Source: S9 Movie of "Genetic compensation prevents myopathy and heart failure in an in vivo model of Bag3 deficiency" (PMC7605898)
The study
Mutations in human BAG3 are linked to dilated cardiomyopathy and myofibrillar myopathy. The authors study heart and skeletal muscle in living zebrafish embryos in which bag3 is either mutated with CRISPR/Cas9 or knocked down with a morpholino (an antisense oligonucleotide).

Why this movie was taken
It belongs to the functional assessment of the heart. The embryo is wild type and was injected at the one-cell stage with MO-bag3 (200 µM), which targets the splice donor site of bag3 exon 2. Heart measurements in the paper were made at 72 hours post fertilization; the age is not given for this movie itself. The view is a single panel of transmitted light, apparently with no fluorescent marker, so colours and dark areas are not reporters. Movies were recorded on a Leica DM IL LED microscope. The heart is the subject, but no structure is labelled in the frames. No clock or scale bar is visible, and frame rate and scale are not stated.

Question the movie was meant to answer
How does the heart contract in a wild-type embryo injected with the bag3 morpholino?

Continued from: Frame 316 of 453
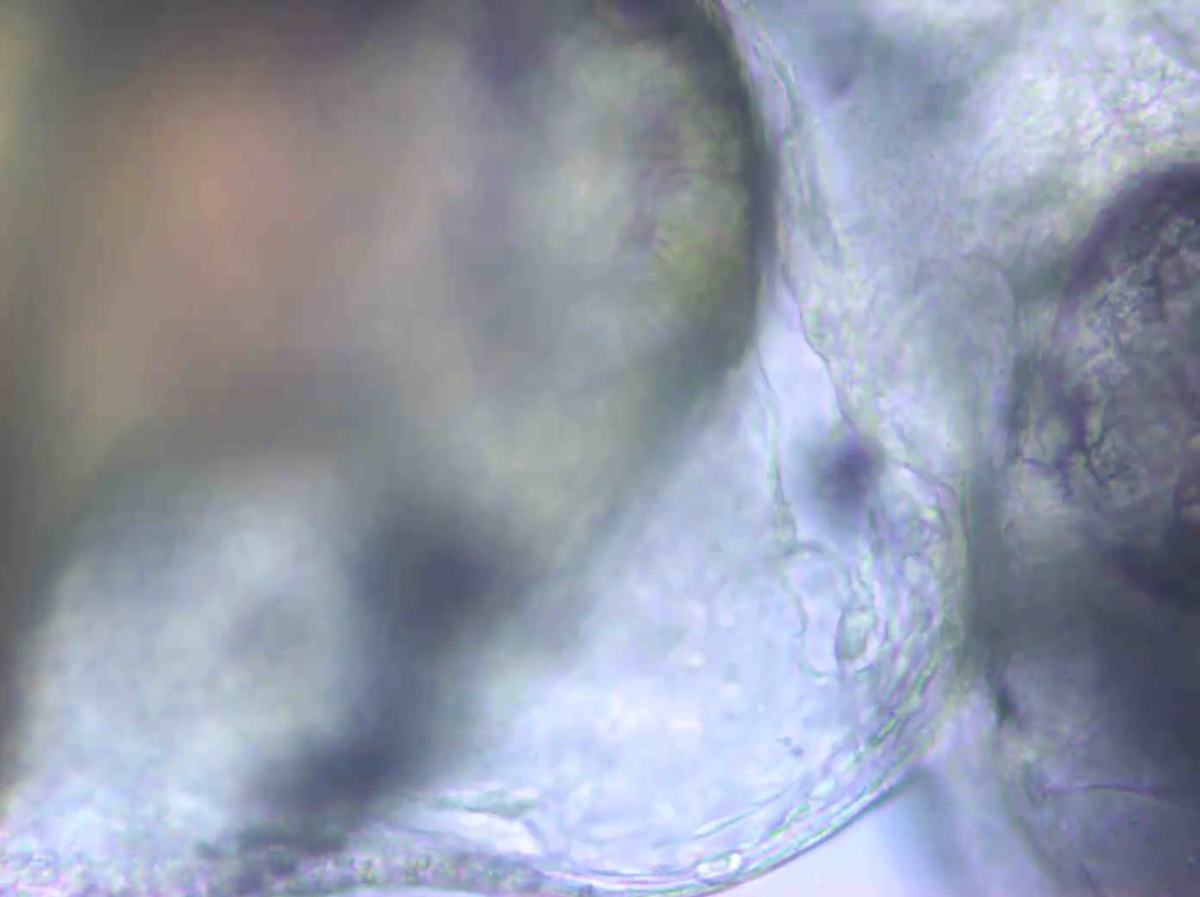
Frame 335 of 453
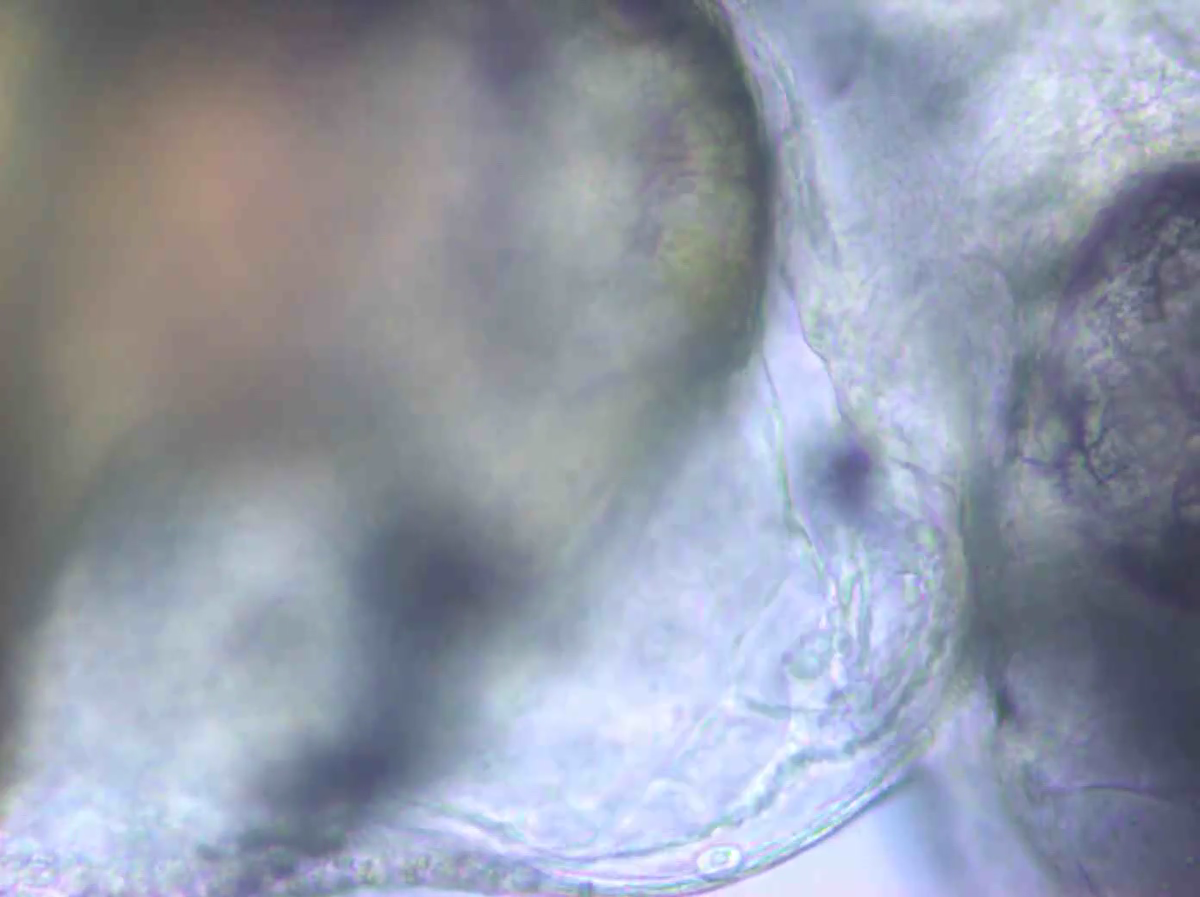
The ventricle, if the beaded wall is ventricular, fills to its limit and then begins another contraction. The compartment beside the yolk keeps its thin arch through frame 322. At 323 the strand is straight, a faint outline bows widely toward the yolk, rounded profiles fill the tissue and the beaded wall presses on the pericardial lining, while the yolk's front margin has moved headward. By 329 the wall has pulled away from the lining along its yolk-ward part, opening a fluid-filled gap that holds through 335. Folds remain and dense granules have not filled the tissue, so shortening is probably incomplete, as at 155.

The thin outline still bows toward the yolk beside the retracting wall. If it is atrium, it has not emptied before the ventricle shortens; if it is the canal side of the ventricle, it is still to be emptied. Blood pushed back, or another layer coming into focus, could also contribute.

Retraction begins 58 frames after that of 271, matching earlier beats, so a regular repeating beat persists despite the morpholino.

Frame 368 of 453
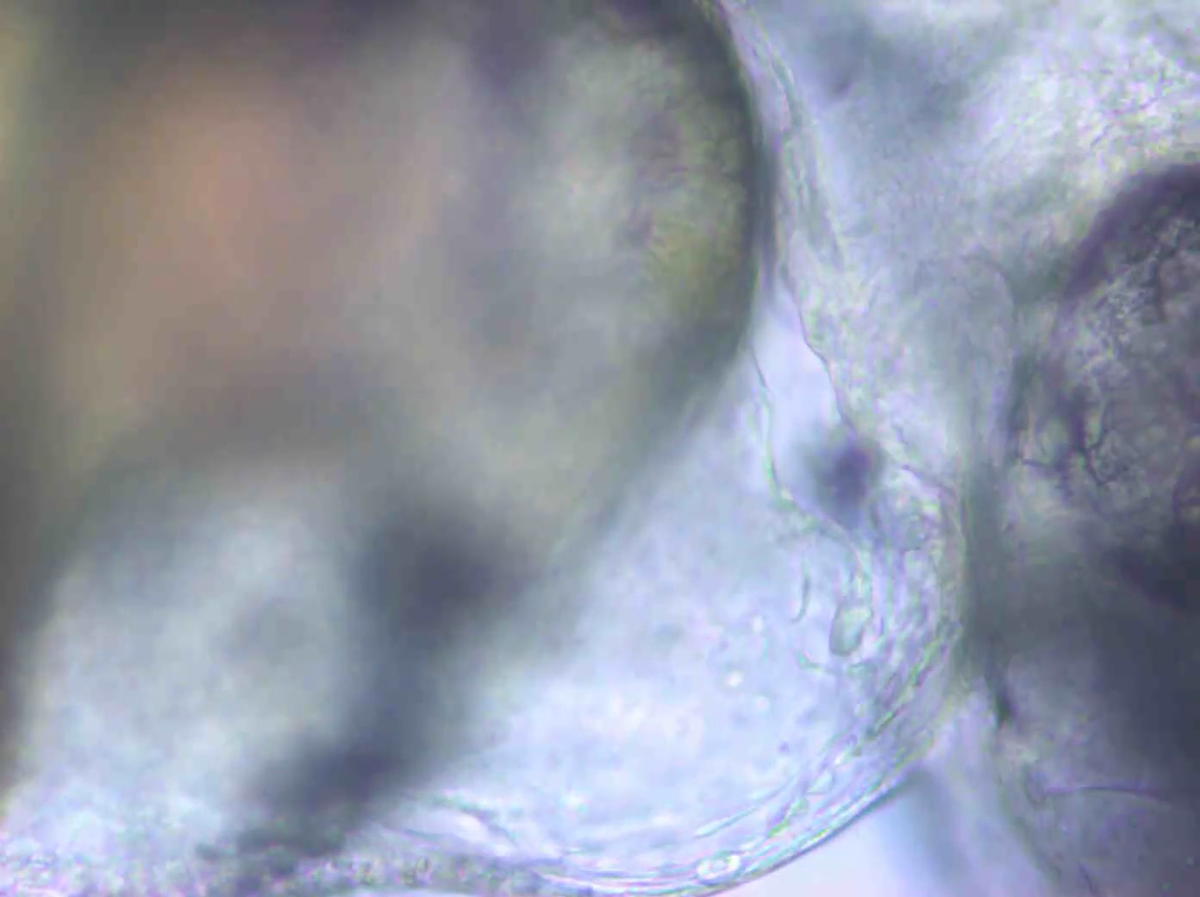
The ventricle, if the beaded wall is ventricular, finishes contracting and then relaxes. At frame 336 the wall is drawn in and a thin outline still bows toward the yolk. At 342 the wall is at its deepest, dense granules fill the tissue, the strand bends headward and the outline has shrunk. By 349 the wall is moving outward, and from 355 to 368 it creeps closer to the pericardial lining. Calcium is probably returning to stores in the ventricle by 349, letting its cardiomyocytes lengthen.

The outline persists well into wall retraction and shrinks as shortening finishes, so the yolk-side compartment empties with the ventricle or just after it. That would fit part of the ventricle near the canal, or an atrium emptying into the chamber as it starts to relax; tilting of the heart could also mimic it.

The wall moves outward 58 frames after 291, again supporting a repeating beat despite the morpholino. The closed loop lengthens and sharpens, perhaps cushion tissue coming into focus. Bright, round specks appear where the compartment bulged, but as they only drift slightly, they show no blood flow.

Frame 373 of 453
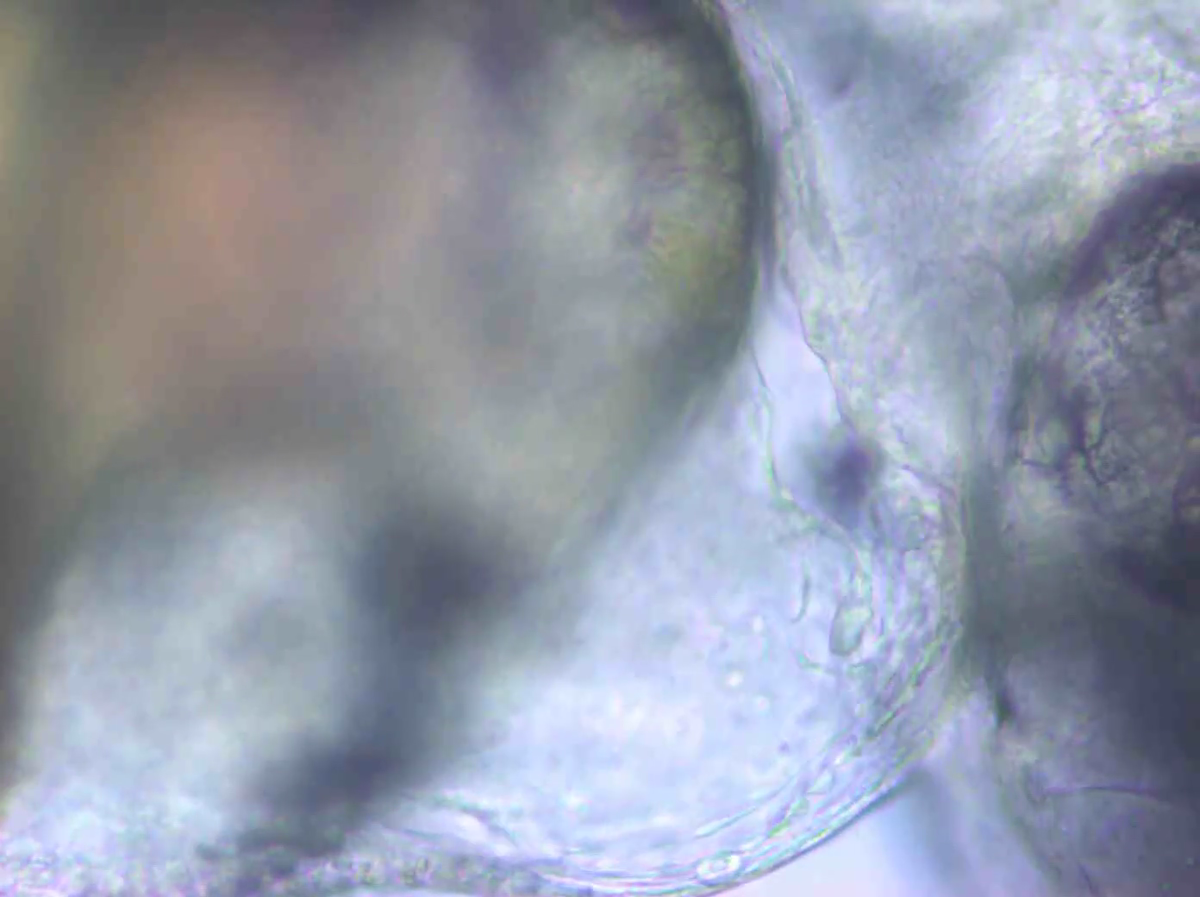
The ventricle, if the beaded wall is ventricular, shows no visible movement and stays relaxed: its wall lies near the pericardial lining, the elongated folds and closed loop are unchanged, and the strand beside the yolk keeps its headward bend. The neighbouring compartment has therefore not visibly begun to refill, which fits earlier turns, where its arch spread only some time after the wall had moved outward. Calcium is probably low in the ventricular cardiomyocytes, leaving their sarcomeres lengthened until the next excitation.

The wall has now stayed out since about frame 351, somewhat longer than in the relaxed stretch from 125 to 141. Even the bright specks keep their places, so repeated video frames probably account for much of this stillness. It cannot be read as a true pause in the rhythm or an effect of losing Bag3, and the specks' immobility is weak evidence against fluid movement.

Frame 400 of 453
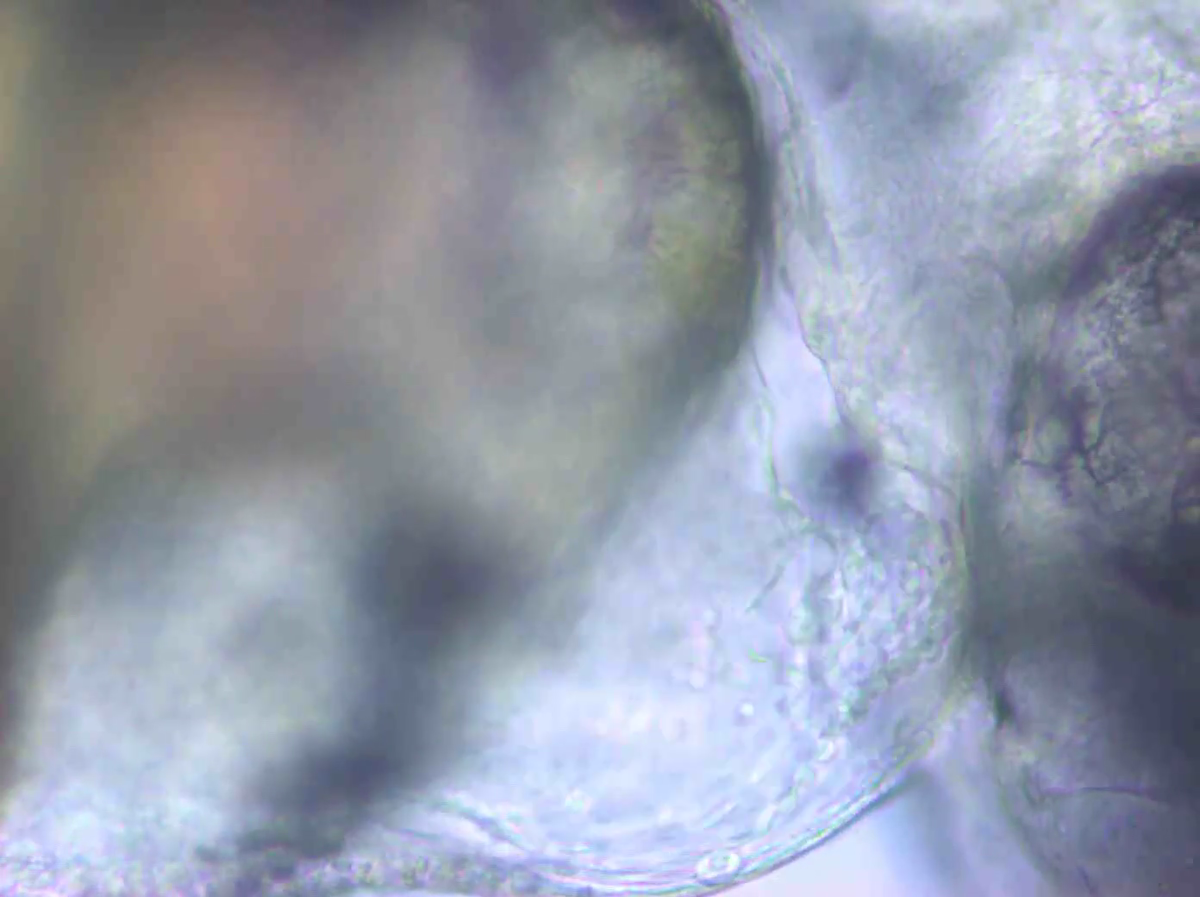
The ventricle, if the beaded wall is ventricular, completes another filling and contraction turn. The strand begins to straighten at frame 374 and is straight by 381, when a broad outline bows toward the yolk, the beaded wall lies against the pericardial lining and the yolk's front margin has moved headward. At 387 the yolk-ward end of the beaded wall has begun to leave the lining while the outline is still wide. By 394 the strand bends headward, the outline shrinks and the whole wall is drawn in; by 400 dense granules replace the elongated folds. An action potential probably released calcium in the ventricle between 381 and 387, and the retraction begins at the yolk-ward end before it reaches the head side.

Fullness of both compartments followed by one retraction fits atrial or inflow contraction filling the ventricle, better than an atrium emptying at the same moment the ventricle shortens.

Bright specks disappear from beside the heart as the outline spreads and reappear once it withdraws, so they are probably particles in pericardial fluid displaced by the beat; their stillness at frame 373 was therefore no evidence against fluid movement. Retraction begins 58 frames after that of 329, again supporting a repeating beat despite the morpholino, with ejection unmeasured.

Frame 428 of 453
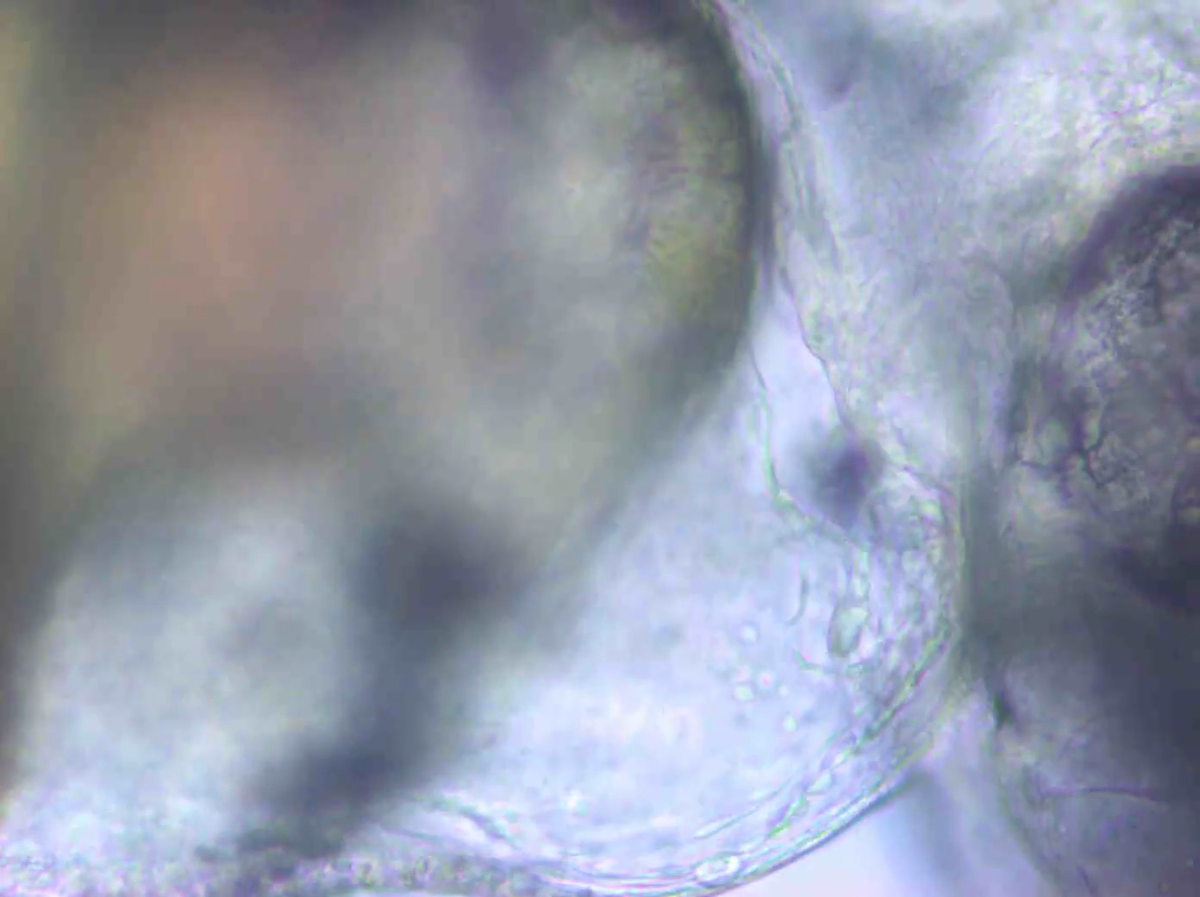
The ventricle, if the beaded wall is ventricular, relaxes again while the compartment beside the yolk stays small. Its wall remains drawn in with dense granules through frame 412 and lies near the pericardial lining by 413, where elongated folds and the closed loop reappear. Calcium is probably being pumped back into stores, letting the cardiomyocytes lengthen. The strand keeps its headward bend and no arch has spread by 428, so the yolk-side bulge again lags well behind ventricular relaxation. Outward movement comes 64 frames after 349, one sampled image later than the usual 58 and so still compatible with a regular beat.

The bright, round specks regroup beside the heart as the wall moves out, then stop when it stops, supporting my view that the beat stirs them in pericardial fluid. In zebrafish, proepicardial cells are released into this fluid and carried around the beating heart until they attach to it [PMC7754311], so some specks could be such cells, though debris is possible. They do not report blood flow.

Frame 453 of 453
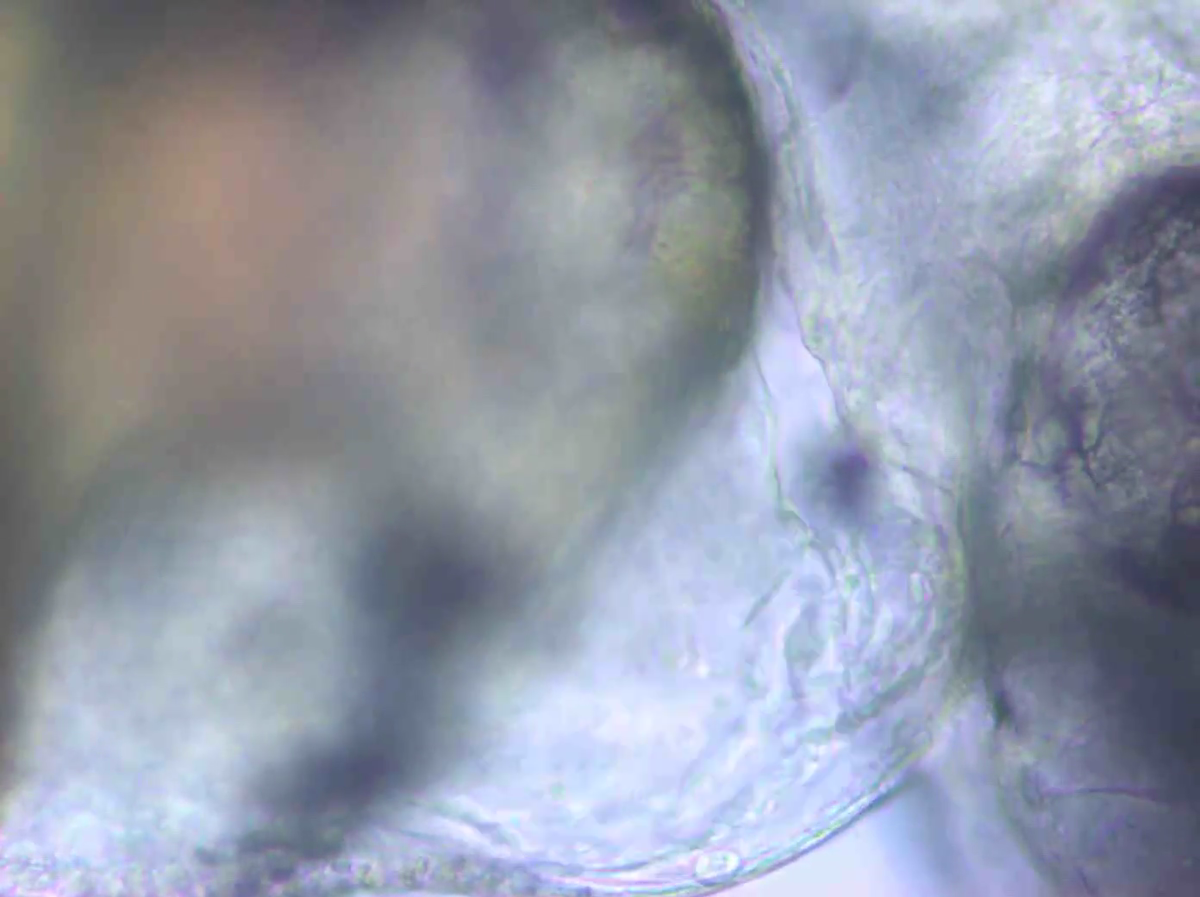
The heart makes a last visible turn and ends the movie in contraction. By frame 432 the strand has a sharp corner and an arch spreads from it, pushing the bright specks aside; by 439 the arch has become an oval and the yolk's front margin has moved headward. At 445 the oval is faint but still wide, rounded profiles crowd the inner tissue and the beaded wall, probably ventricle, presses on the pericardial lining, its fullest state. At 452 the wall has pulled away and opened a fluid-filled gap, the strand tilts headward and angular folds fill the tissue, the same early stage of shortening as at 97, 155 and 271.

The yolk-side bulge again grows together with the ventricle's filling and is still wide at 445, just before retraction. This fits an atrial or inflow contraction topping up the ventricle better than an atrium that alternates with it, though backflow or rotation could contribute. Clear retraction comes 58 frames after 394.

Repeated, coordinated contraction therefore persists after morpholino injection. Without a time scale or traceable blood cells, the movie cannot show whether rate, force or output is normal.

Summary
The embryo's heart beats repeatedly and evenly. Normally excitation passes from the thin-walled atrium to the ventricle, calcium release shortens the sarcomeres, and calcium removal lets each chamber lengthen and refill. I infer this machinery, and the chamber names are probable.

The beaded wall, probably ventricle, abruptly leaves the pericardial lining at about frames 33, 91, 149–155, 214, 271, 329, 387–394 and 445–452, so eight contractions begin in the movie, the last cut off by its end. It is most drawn in near 39–45, 104, 162–168, 220–226, 278–284, 342 and 394–407, and returns near 52, 110–123, 175, 233, 291, 349 and 413. It then creeps outward until a last, fast filling step.

In that step, just before each retraction (26, 84, 142–149, 207, 265, 323, 381, 439–445), the strand from the yolk straightens, the yolk's front margin moves headward, a thin-walled outline bulges toward the yolk, and the beaded wall presses on the lining. Bulge and wall are fullest together. This fits an atrial or inflow contraction topping up the ventricle better than an atrium filling in alternation with it. Each image is repeated for six or seven frames, so a beat of about 59 frames is seen in about nine images; intervals vary by no more than one image. This gives neither a heart rate nor evidence of arrhythmia.

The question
The movie answers partly. The myocardium of this injected embryo can be excited, shorten and relax in a repeatable order. Wall retraction is clearest at frames 39, 104, 162–174, 220–226, 278–284, 342 and 400, with relaxation at 123, 181, 239, 303, 355 and 419.

Whether contraction is normal is not settled. In the paper's movies captioned as regular (S8, *bag3* mutants; S10, mutants with MO-bag3; S13, wild type with MO-bag1), blood-coloured filling of the chambers comes and goes with the beat. Here colour in the heart varies no more than in the background, as in S11, captioned as reduced, and the heart lies beside a wide fluid space. This suggests that little blood moves through the part in focus, though focus and view differ between movies. If all files share one frame rate, which is not stated, the beat here (about 59 frames) is longer than in those regular movies (about 40–45) and shorter than in S11 (about 75). A camera slower than the heart could also hide beats. Bag3 loss is not shown here. *bag3* mutants made in another laboratory had no evident embryonic phenotype [PMC6826022], so continued beating could reflect incomplete knockdown, compensation or Bag3 being dispensable at this stage, and any defect still needs a control for the morpholino itself.

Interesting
1. The heart occupies the head side of a wide fluid space, tethered toward the yolk by a thin strand (frames 1, 335). The strand could be inflow tissue stretched by pericardial oedema. Confidence is low to moderate. Compare pericardial area with control-morpholino siblings, and label myocardium and endocardium with *myl7* and *kdrl* reporters.

2. The yolk-side outline and the beaded wall are fullest at the same time, as the strand tightens and the yolk margin shifts headward (207, 265, 381). The outline could be the canal side of the ventricle filled by atrial contraction, an atrium still full as the ventricle shortens, or a rotating heart. The coincidence is fairly certain, its cause is not. High-speed imaging of *gata1*-labelled blood cells with calcium imaging would separate these.

3. Rounded granules fill the tissue during retraction and give way to folds on relaxation (104, 226, 284). They could be bulging cardiomyocytes, crowded blood cells or another focal plane; they are not visibly blood-coloured. The recurrence is clear, but their identity is uncertain. Membrane-labelled cardiomyocytes and blood reporters, imaged in gated light-sheet volumes with and without the morpholino, would identify them.

